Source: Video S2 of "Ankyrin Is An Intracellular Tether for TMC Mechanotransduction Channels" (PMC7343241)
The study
The authors test whether TMC channel proteins and their binding partners have a role in how C. elegans neurons and body wall muscles respond to mechanical force.

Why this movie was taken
It is part of the test of body wall muscles. A day 2 adult tmc-1(ok1859) mutant is held, trapped but not physically restricted, in a 50 × 50 µm microfluidic channel. A pair of 500-µm-wide PDMS membranes, driven by pressure, press on the body: one 30 psi touch lasting 1 s, given 10 s after recording starts. Muscles express GCaMP3 (brighter when calcium rises) and tagRFP (calcium-independent reference, used to correct for movement). A beamsplitter records both colours at once, so the two greyscale halves should show the same animal; which half is which is not labelled. 20x objective, 8 frames per second, recording continuing 20 s after the stimulus. No scale bar or clock.

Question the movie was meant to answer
Does calcium in the body wall muscles change when this animal is touched, and if so when and where?

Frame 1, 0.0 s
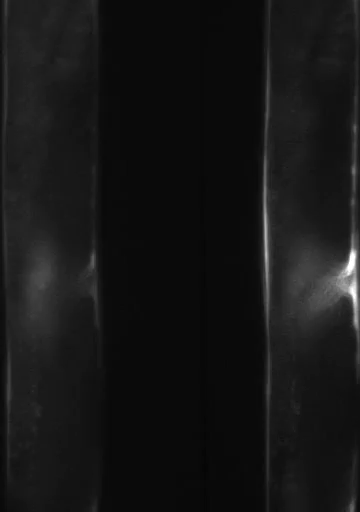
The body wall muscles drive the worm's bending: they lie in four longitudinal quadrants beneath the hypodermis and cuticle, and here show mainly as thin strips along both flanks, seen nearly edge-on. From other work, acetylcholine from motor neurons depolarizes them, EGL-19 calcium channels open, and ryanodine receptors can add stored calcium, while GABA relaxes the opposing side. The press will ask whether force also raises muscle calcium when TMC-1, if this is the mutant, is missing. A rise could begin in the muscle itself or arrive through touch neurons and motor circuits, and this recording alone may not separate the two.

The animal is now unstimulated, about 10 s before the press, and lies straight with no visible bend. Muscle signal is uneven along the flanks. The strongest comes from a fan of fibres converging on one flank, probably the vulval muscles that open the egg-laying slit, so activity there could reflect egg laying rather than touch. The same fan is much dimmer in the other half, but with GCaMP3 and tagRFP unassigned, that mismatch cannot be read as high calcium. The diffuse glow inside the body is probably out-of-focus muscle or gut and egg autofluorescence. This frame gives a baseline, not evidence of activity.

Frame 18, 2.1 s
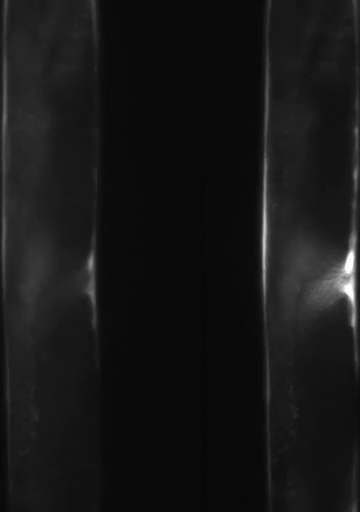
The body wall muscles change their calcium pattern without being touched, since the press is still about 8 s away by the stated timing. In the dimmer half, the flank opposite the presumed vulval muscles brightens along a long stretch level with and to one side of them, while a separate stretch on their other side fades. The same flank in the other half stays nearly steady. That mismatch makes the dimmer half the likelier GCaMP3 view and the brighter one tagRFP, though still an inference. Motor neurons probably drive this shift, exciting some muscle groups while others relax, with little visible bending because the channel confines the animal.

The vulval muscles join in after about 1.4 s. Their signal rises by roughly half in the dimmer half but hardly changes in the unsaturated parts of the other, so a calcium rise is likelier than contraction or a focus shift alone. The deeper glow fades in the dimmer half and stays almost level in the other, which also favours falling calcium, probably in out-of-focus muscle. Any response to touch must therefore be judged against this spontaneous activity.

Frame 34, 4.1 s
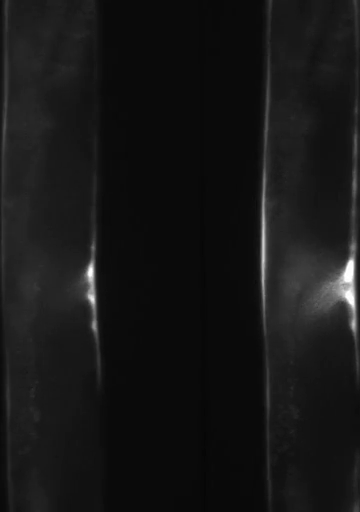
The ventral muscles around the presumed vulva probably raise their calcium before any touch, while the muscle opposite them on the dorsal flank quiets. In the dimmer half, the vulval muscles and the ventral strip extending to one side brighten mostly between 2.1 and 3.1 s, then level off or dip slightly. The dorsal strip at the same level fades over the same interval, reversing its earlier rise. Both flanks change far less in the other half, which strengthens the reading of the dimmer half as GCaMP3. The vulval muscles are near saturation there, but their unsaturated margins hold steady too.

Opposite changes on the two flanks fit the bending circuit known from other work: cholinergic motor neurons excite ventral muscle and also drive GABA neurons that relax dorsal muscle. In freely moving worms, vulval muscles twitch as the adjacent ventral body wall muscles contract, often without releasing an egg [PMC5142809], so this need not mean egg laying, and no egg emerges. A small shift along the body may contribute, but it cannot explain a two-fold vulval rise confined to one half.

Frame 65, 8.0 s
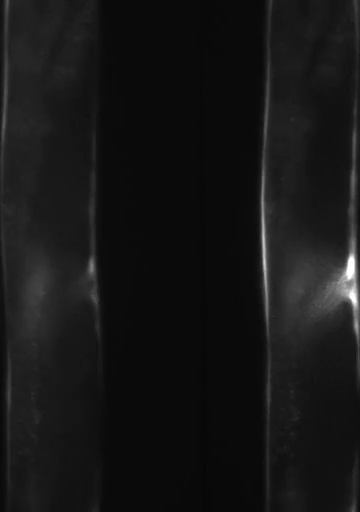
The vulval muscles and the ventral muscle beside them let their calcium fall back, while activity passes along the body to the other side of the vulva. In the probable GCaMP3 half, the vulval signal and the strip that had brightened with it fade progressively, leaving both much dimmer by 8.0 s. Ventral muscle on the vulva's opposite side strengthens modestly, mainly after 6.7 s. Dorsal muscle changes more: the long stretch beyond the vulva that was still active at 4.1 s goes dark by about 6 s, then lights up again by 7.5 s, while its tagRFP changes little. Dorsal muscle facing the fading ventral stretch also strengthens slightly. The vulval fan stays bright in the other half, so simple loss of focus is unlikely.

The body curves slightly too. A dorsal bulge that lay level with the vulva when its ventral muscle was active now sits opposite the newly brighter ventral muscle, as ventral shortening would produce. Together these changes suggest a weak, motor-neuron-driven bend shifting along the trapped body, though the head end is unknown. A diffuse glow that grows deep beside the vulva in the GCaMP3 half, with little change in tagRFP, is probably calcium in out-of-focus muscle, its source uncertain.

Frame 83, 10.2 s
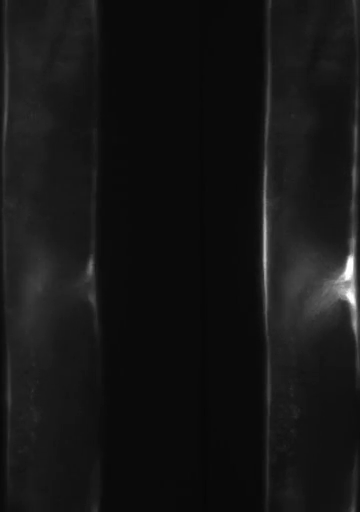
The muscles let the weak pre-touch bend relax, and the membranes have not yet visibly moved the body by 10.2 s: its width is unchanged. In the probable GCaMP3 half, ventral muscle on the recently active side of the vulva fades gradually to about half. The long dorsal strip farther along that side fades too until about 9.7 s, then begins to recover, while its tagRFP holds almost steady. The dorsal bulge flattens over the same interval, so changing motor drive probably accounts for all of this.

The vulval muscles and the ventral strip beside them are back at their pre-activity level. Between 9.8 and 10.2 s the vulval fan draws into slightly sharper fibres in both halves, which fits a small relaxation or focus shift, and the dimmer vulval group turns up only marginally in GCaMP3. Calcium around the vulva is therefore low and nearly steady just before touch, a clear baseline, although the recovering dorsal strip shows that motor drive is not fully at rest.

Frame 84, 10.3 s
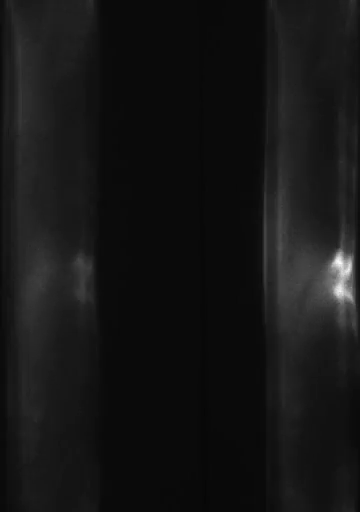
The body wall muscles are now being squeezed: within about 0.1 s, both flanks move inward along almost the whole visible length, too fast and too symmetric for a motor-driven bend. This is the onset of the press.

The dorsal and ventral strips blur, and each now appears as an outer and an inner line. The outer line matches the muscle's position just before, so this exposure has probably caught the muscle both before and after it moved. The vulval muscles appear twice for the same reason, which should not be read as a contraction. From other work, muscle is anchored through the hypodermis to the cuticle, so indentation should deform it directly.

Because both halves change alike, this is movement rather than calcium. The probable GCaMP3 half shows no selective brightening, but even if force-gated channels opened at once, the indicator would lag, and blur could hide a small rise.

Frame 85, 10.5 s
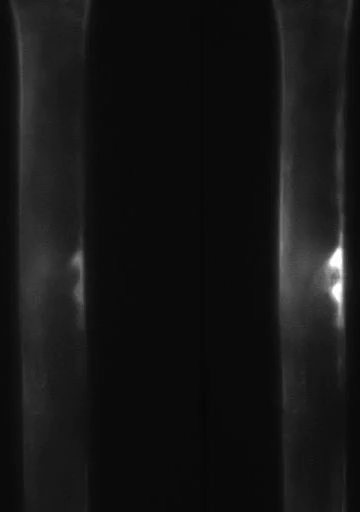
The body wall muscles are now held under compression: the flanks have settled as single, sharp lines, and the body is nearly a third narrower than just before the press. Toward one end the body flares back outward, probably where the membrane's edge leaves a steep strain gradient. Because a worm's fluid-filled body resists volume change, its contents probably shift lengthwise or out of the focal plane, stretching tissue.

The vulval muscles now form two wedges on either side of a dim gap, probably the anterior and posterior groups flanking the vulva. They already brighten more in the probable GCaMP3 half than in tagRFP: one group gains about half and the other about doubles, while tagRFP changes by about a tenth. Ventral muscle adjoining one group also begins to show in GCaMP3. Compression and refocusing should act on both halves, so a calcium rise has probably started within about 0.2 s of onset, although tagRFP saturation and the changed shape blur the comparison. A start this early suits force acting directly on muscle, but fast neurons could also relay it. Elsewhere, body wall muscle shows no clear selective rise yet.

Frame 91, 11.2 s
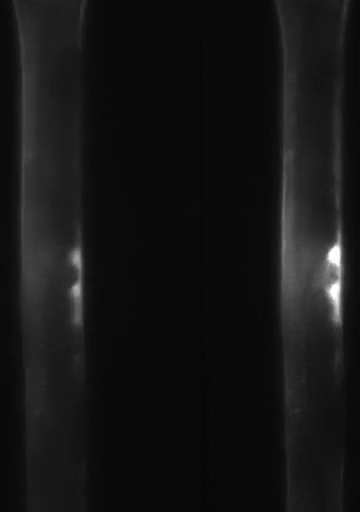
The vulval muscles and the ventral muscle adjoining them raise their calcium while the membranes still hold the body, about 0.2 to 0.9 s after onset. In the likely GCaMP3 half, both vulval groups brighten steadily, as does the ventral strip beside one of them. Where tagRFP is not saturated, the GCaMP3-to-tagRFP ratio climbs by about half in both groups and more than doubles in the strip. The gradual climb after the main squeeze fits calcium accumulation and the indicator's lag better than the abrupt displacement seen earlier. Both groups become rounder and the body narrows slightly more, so shape and focus may add to the signal, but the total tagRFP signal of the two groups changes little.

Force could activate these muscles directly, through stretch, or via touch, motor and egg-laying neurons. In other work, acutely raising internal pressure by injection activates the egg-laying circuit, with vulval muscles among the first to respond [PMC12633729]. Elsewhere, the dorsal and ventral strips are too blurred and displaced under the membranes for a fair comparison, so the reach of the response cannot be judged while the press lasts.

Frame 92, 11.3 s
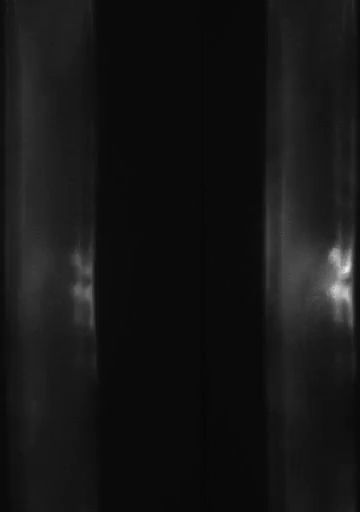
The membranes are releasing the body, and the muscles spring back outward with the body wall within about one frame (0.1 s). Each flank now shows an inner line at its compressed position and an outer line near its relaxed one, so this exposure probably blends both states, as at 10.3 s. Release comes about 1 s after the inward squeeze, matching the programmed touch and confirming that squeeze as the press. Recoil this fast and nearly symmetric fits elastic cuticle and internal pressure, not muscle activity.

The vulval muscles appear twice for the same reason, and their signal falls in both halves because the exposure is shared between two positions, so that drop is not evidence that calcium is falling. In the probable GCaMP3 half, the outer, relaxed image of the ventral strip beside the vulva is already clearer than it was just before the press, as it would be if calcium had risen during the hold. Release is itself a mechanical stimulus; in other work, touch neurons respond to both onset and offset, so further activity could still follow.

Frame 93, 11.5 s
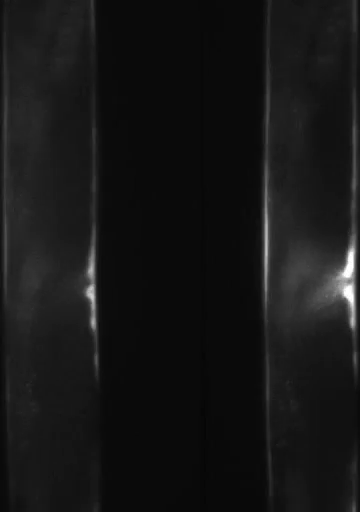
The body wall muscles have returned to their uncompressed position within about 0.1 s of the previous frame, and several now hold more calcium than just before the press. Each flank is again one sharp line at nearly full body width. So complete a rebound shows that cuticle and internal pressure store the strain elastically, and no lasting indentation is visible.

Because shape and focus nearly match those at 10.2 s, the two moments can be compared directly. In the probable GCaMP3 half, relative to tagRFP, one vulval group has about doubled and the other risen four- to five-fold. The ventral strip beside it, barely detectable before, is now bright, ventral muscle on the other side of the vulva has more than doubled, and the dorsal strip opposite the vulva has gone from faint to clear. The tagRFP strips are nearly the same as before. This is a touch-timed calcium rise in body wall as well as vulval muscle.

The rise is local: the long dorsal strip beyond the vulva is unchanged and dorsal muscle on the other side has dimmed. It may come from force on the muscle, from neurons excited by the touch, or by chance from a spontaneous bout. Both flanks rising together, instead of trading as before touch, makes a simple bend less likely.

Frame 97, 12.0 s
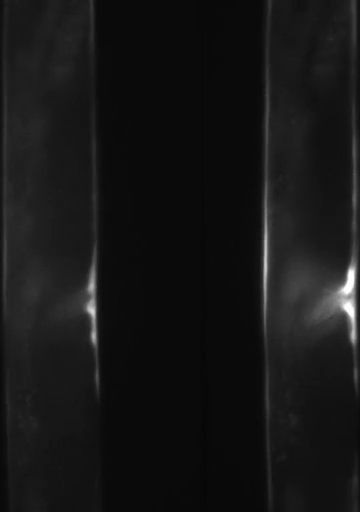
The worm's tissue travels along the channel after release while most of the touch-timed muscle calcium persists. The vulva moves toward the side of its brightest ventral strip by about a sixth to a fifth of a body width in 0.5 s, starting slowly and then keeping a roughly steady pace. Tissue farther toward the opposite end moves only about half as far, so the body lengthens as well as slides. Elastic recoil should be fast and then slow, so muscle activity outside the view or fluid flow in the channel is at least as likely. An escape movement is possible, but the head end is unknown and one slide cannot show it.

In the probable GCaMP3 half, the vulval groups and the ventral strip between them and the leading side stay as bright as just after release, well above their level before the press. Ventral muscle on the other side and the dorsal strip opposite the vulva begin to dim, while their tagRFP counterparts stay level. So body wall muscle did respond around the time of touch, and part of that response is already fading. Fibres fanning inward from the vulva become more distinct in both halves, favouring focus or shape change over calcium.

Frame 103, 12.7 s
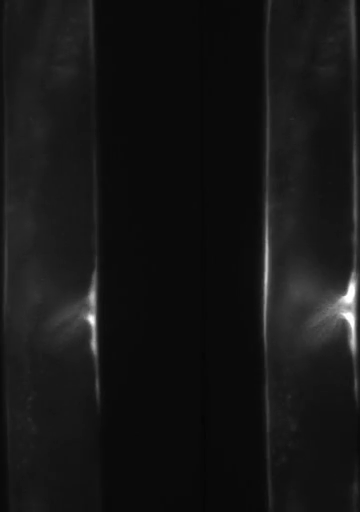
The worm's lengthwise slide is running out, and the touch-timed calcium is clearing from some body wall muscles while it persists around the vulva. The vulva moves on in the same direction by about a tenth of a body width, mostly before 12.4 s, then nearly stops. This slowing makes passive settling after release plausible, though a crawl that ended would look alike.

In the probable GCaMP3 half, the dorsal strip opposite the vulva falls to roughly half of its level just after release, as does ventral muscle on the far side of the vulva; tagRFP stays nearly level. A decline over about a second fits calcium being removed, blurred by the indicator's own decay. The ventral strip beside the vulva keeps its signal as it travels.

The vulval group next to that strip gains a little more, and the fibres fanning inward go from faint to distinct by about 12.4 s, then hold. Their tagRFP counterparts mainly sharpen, with no overall gain, so a further modest calcium rise is likely, perhaps from delayed touch signalling or egg-laying activity. The slit does not visibly open, and no egg emerges.

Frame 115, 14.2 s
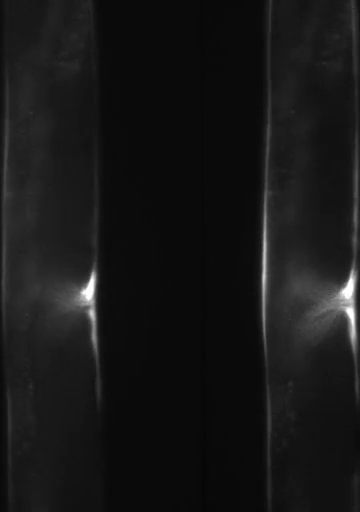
One of the two vulval muscle groups now raises its calcium strongly while its partner quiets. In the probable GCaMP3 half, the group farther from the clear ventral strip brightens from about 12.8 s and reaches the ceiling of the recording by about 13.4 s. The other group and its inward fibres dim, though both groups stay bright in tagRFP. Opposite changes argue against a general focus shift, but tagRFP saturation and slight body roll leave some doubt. Such uneven activity of the two groups would not open the slit well, and no egg emerges; in other work, coordinating them depends on the HSN neurons [PMC5142809].

Body wall muscle also changes modestly. In GCaMP3 the dorsal strip strengthens, first opposite the vulva and from 13.4 s farther along, while ventral muscle holds level except at the far end of the view, where it fades. TagRFP changes less. With only a slight dorsal bulge, this resembles the motor-driven activity before touch.

The vulval rise begins about 1.5 s after release, so direct force gating is unlikely for this second step. Delayed touch signalling, egg-laying activity or a spontaneous motor rhythm all fit, and one trial cannot separate them.

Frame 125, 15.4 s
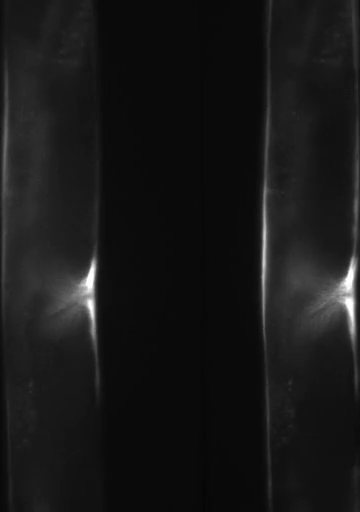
The muscles keep shifting activity locally, in a pattern closer to the motor rhythm seen before touch than to the widespread rise at release. In the probable GCaMP3 half, the dorsal strip stays about level opposite the vulva but nearly doubles farther along, on the side of the more active vulval group, mostly by about 14.9 s. Ventral muscle on that side stays faint. The dorsal tagRFP pattern hardly moves, so calcium probably rises in neighbouring dorsal muscles as motor drive travels along the body.

The inward vulval fibres and the quieter vulval group partly recover in GCaMP3, while the active group stays bright but draws out longer and thinner. The contrast between the two groups at 14.2 s was therefore brief. Fibres also sharpen in tagRFP, so focus or shape contributes.

The vulva slides back by about a tenth of a body width, opposite to its post-release drift, which favours weak muscle activity or fluid flow over simple settling. No egg emerges. About 3 to 4 s after release, this dorsal change cannot be tied to touch by timing alone.

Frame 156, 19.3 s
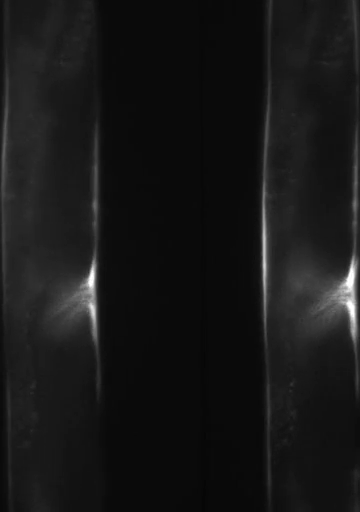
Ventral body wall muscle beyond the vulva raises its calcium as dorsal muscle facing it quiets, as expected when motor neurons switch drive between flanks. Before that switch, the opposite state builds: in the probable GCaMP3 half the dorsal strip strengthens until about 17.4 s, including the part opposite the vulva, and the quieter vulval group catches up with its partner. Then the long ventral stretch, faint until about 17.4 s, brightens about four-fold, mostly from 18.0 s, and the dorsal strip dims. TagRFP changes by about a tenth, so focus or movement adds little.

The dorsal wall bulges slightly opposite the newly active ventral muscle, repeating the pairing seen before touch at 8.0 s. That repeat, about 8 s after release, favours ongoing motor rhythm over a touch response.

Both vulval groups dim together in GCaMP3 from about 17.9 to 19.0 s, then start to recover by 19.3 s, while tagRFP stays bright, so vulval calcium probably dips and returns. This follows the ventral switch only loosely. No egg emerges.

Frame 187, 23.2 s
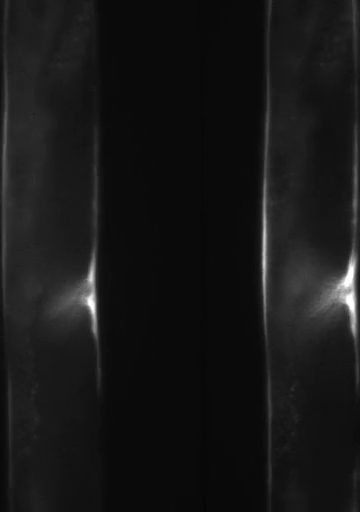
Motor drive appears to swing away from ventral muscle, ending most of the activity noted at 19.3 s. In the probable GCaMP3 half, the ventral stretch beyond the vulva holds until about 20.9 s, then fades to about half by 23.2 s. The dorsal strip facing it strengthens over the same turn, peaking around 21.7 s before easing, and the part closer to the vulva stays modestly brighter than at 19.3 s. The tagRFP strips change little, so falling ventral calcium is likelier than focus loss. About 12 s after release, this fits the recurring bending rhythm rather than a touch response.

The vulval muscles also trade activity. The group that had dominated dips around 20.4 s, both groups swell and brighten by about 21.5 s, and then that group dims strongly, leaving its partner brighter, the reverse of 14.2 s. The inward fibres blur in both halves and the vulval outline changes in tagRFP too, so contraction, roll or focus contributes. Still, the first group's GCaMP3 decline while its tagRFP stays bright favours falling calcium. Such twitching without egg release is known from other work [PMC5142809], and no egg emerges here.

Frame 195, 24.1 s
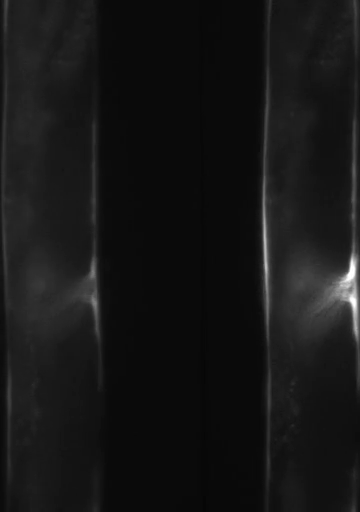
The vulval muscles let their calcium fall together, ending the activity noted at 23.2 s instead of passing it between the two groups. In the probable GCaMP3 half, one group and its inward fibres continue dimming and the other joins from about 23.3 s, both falling fairly steadily to about half or less by 24.1 s. The ventral strip beside them dims too. In tagRFP the fan stays bright and its fibres sharpen, so loss of focus cannot easily explain the fade. Falling signal in GCaMP3 is also not hidden by saturation, making this one of the cleaner calcium changes here. A decline over about a second fits calcium being pumped out or back into stores after excitation stops, blurred by the indicator's own decay.

The dorsal strip farther along on the first group's side also weakens sharply in GCaMP3. Ventral muscle facing it brightens briefly, peaking near 23.7 s, and is back at its starting level by 24.1 s, so any ventral swing of motor drive is short-lived. Nearly 13 s after release, no touch response need be invoked, and no egg emerges.

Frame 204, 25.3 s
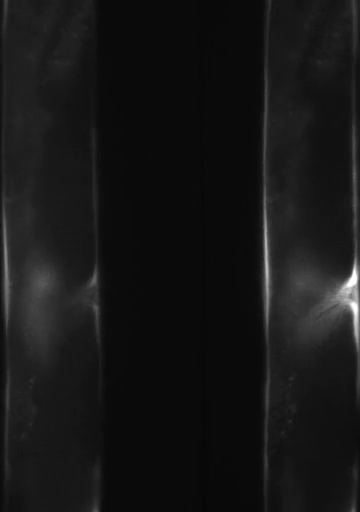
Motor drive now swings to the dorsal side near the vulva. In the probable GCaMP3 half, the dorsal strip directly opposite the vulva stays faint until about 24.3 s, then climbs about five-fold by 25.3 s, well above its level just after the press. Ventral muscle on both sides of the vulva fades, and the vulval muscles continue their decline. The dorsal tagRFP strip is already bright and changes little, so a calcium rise is much likelier than better focus. The slight dorsal bulge flattens, as dorsal shortening could produce.

A diffuse glow deep to the vulval fibres, nearer the dorsal side, also strengthens in GCaMP3, beginning slightly before the dorsal strip, while its tagRFP counterpart stays nearly steady. It is therefore probably calcium in out-of-focus muscle, perhaps another dorsal quadrant or uterine muscle, rather than autofluorescence. Starting about 13 s after release, this reciprocal switch fits the recurring motor rhythm better than touch.

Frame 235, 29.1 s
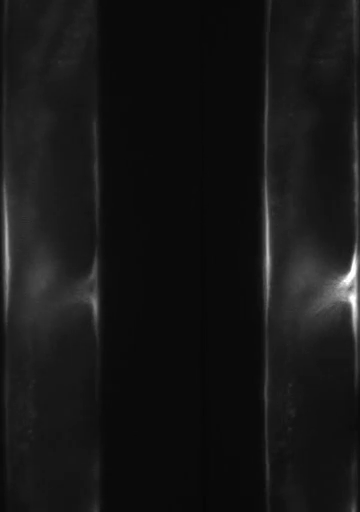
The vulval muscles take up calcium again after their trough, while dorsal muscle opposite them stays active. In the probable GCaMP3 half, that dorsal strip climbs until about 26 s, to its highest level of the recording, and eases only slightly afterwards. Both vulval groups and their inward fibres keep dimming until about 27.1 s. The group that was dimmer at 25.3 s then leads the recovery, clearest by 28.5 s, and the inward fibres return with it. The tagRFP fan was bright throughout, so focus alone does not explain this.

Ventral muscle beyond the other vulval group also strengthens from about 27 s, so dorsal and ventral muscle are now active together near the vulva and the reciprocity noted at 25.3 s is incomplete. Dorsal muscle farther along, on the recovering group's side, fades in GCaMP3 more than in tagRFP. The deep glow also weakens after about 27.9 s, as falling calcium in out-of-focus muscle would explain.

The worm slides roughly a tenth of a body width, mostly after 28.5 s, and no egg emerges. Nearly 18 s after release, this looks like ongoing motor and vulval activity. That the strongest dorsal signal comes so late shows that size alone does not mark a touch response here; timing must.

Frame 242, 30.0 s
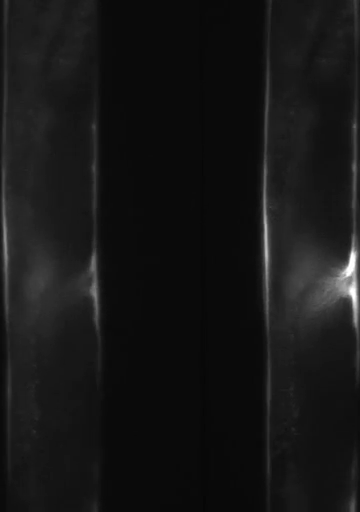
The muscles near the vulva resume reciprocal activity, with dorsal muscle letting its calcium fall as ventral muscle probably takes over. In the probable GCaMP3 half, the dorsal strip opposite the vulva dims progressively from about 29.2 s to about two-thirds, while its tagRFP counterpart barely changes. The ventral stretch that began strengthening around 27 s becomes slightly clearer. The body also bows slightly, bulging dorsally opposite that stretch, as ventral shortening would produce. So the dorsal and ventral overlap noted at 29.1 s was probably a transition between drives, and this repeats the pairing seen at 8.0 s, before touch, and at 19.3 s.

The worm slides about another tenth of a body width toward the active ventral stretch. In GCaMP3 the inward vulval fibres fade while the groups along the wall stay visible, one of them brightening, but both halves change shape, so roll or focus may contribute. No egg emerges. Nearly 19 s after release, this looks like continuing motor rhythm, unlike the joint rise of vulval, ventral and nearby dorsal muscle that accompanied the press.

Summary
Motor neurons drive the body wall muscles along dorsal and ventral flanks, and muscle calcium sets contraction. The probable GCaMP3 half shows this drive without touch: ventral and vulval muscle brighten by 4.1 s as the dorsal muscle opposite fades, then activity shifts along the body by 8.0 s and calcium around the vulva is low by 10.2 s. The other half, probably tagRFP, is steadier.

The membranes squeeze the body at 10.3 s and narrow it by about a third. They release it at about 11.3 s, and by 11.5 s cuticle and internal pressure have restored its width. During the hold the vulval muscles and adjoining ventral muscle gain calcium. At 11.5 s they, ventral muscle on the vulva's other side and the dorsal strip opposite are all brighter than at 10.2 s, with tagRFP nearly unchanged. The dorsal and far ventral rises fade by 12.7 s; the vulval one grows from about 12.8 s.

Dorsal and ventral muscle then resume local, partly reciprocal activity, with ventral muscle favoured at 19.3 s, dorsal opposite the vulva at 25.3 s and ventral again by 30.0 s. The vulval muscles stay active until calcium falls at about 24 s, and partly recover by 28.5 s. No egg emerges.

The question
Yes, calcium changes around the touch, though one trial cannot prove that touch caused it. The vulval and adjoining ventral muscles rise within about 0.2 s of onset and keep climbing while pressed. With shape restored at 11.5 s, body wall muscle on both flanks near the vulva is above its pre-touch level, while dorsal muscle farther along is unchanged on one side and dimmer on the other. The rise in the ventral strip beside the vulva is larger than any spontaneous change over the same 1.25 s elsewhere in the recording, and no other moment shows the same muscles rising together. Against this, the levels reached resemble spontaneous peaks at 1.5 to 4 s, and the dorsal muscle is far brighter at 26 s.

If this is the mutant, some muscle response to touch survives without TMC-1, either in the muscle itself or relayed by neurons. The companion movie, wild type by file order, also brightens along its ventral flank across the press. One animal of each cannot show whether the mutant's response is smaller; that needs repeated trials, rescue, corrected GCaMP3/tagRFP ratios and recordings with synaptic transmission blocked.

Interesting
1. The vulval response comes in two steps: a rise during the press, then a stronger one from about 12.8 s that begins in one group and keeps the vulval muscles active until about 23 s. Stretch may start it and the egg-laying circuit prolong it, since acute internal pressure activates that circuit in other work [PMC12633729]. Confidence is high for both steps, moderate for a link of the first to touch and low for the second. Sham presses, randomized timing and silencing HSN or touch neurons would test it.

2. Dorsal and ventral muscle trade calcium with little bending (4.1, 19.3, 25.3 s), but during touch both flanks near the vulva rise together. The motor rhythm may need little movement feedback, and touch may override its reciprocity. Confidence is moderate, because the trading is local and incomplete. Longer recordings with motor neurons imaged or silenced would test it.

3. A deep glow in the probable GCaMP3 half is strong when vulval calcium is low (0.0, 9.3, 25 to 27 s) and weak when it is high (4.1, 12.0, 19.3 s). Uterine or other out-of-focus muscle may oppose vulval activity. Confidence is moderate for the pattern and low for its source, because tagRFP follows it slightly, so position contributes. Volumetric imaging and tissue-specific GCaMP would test it.

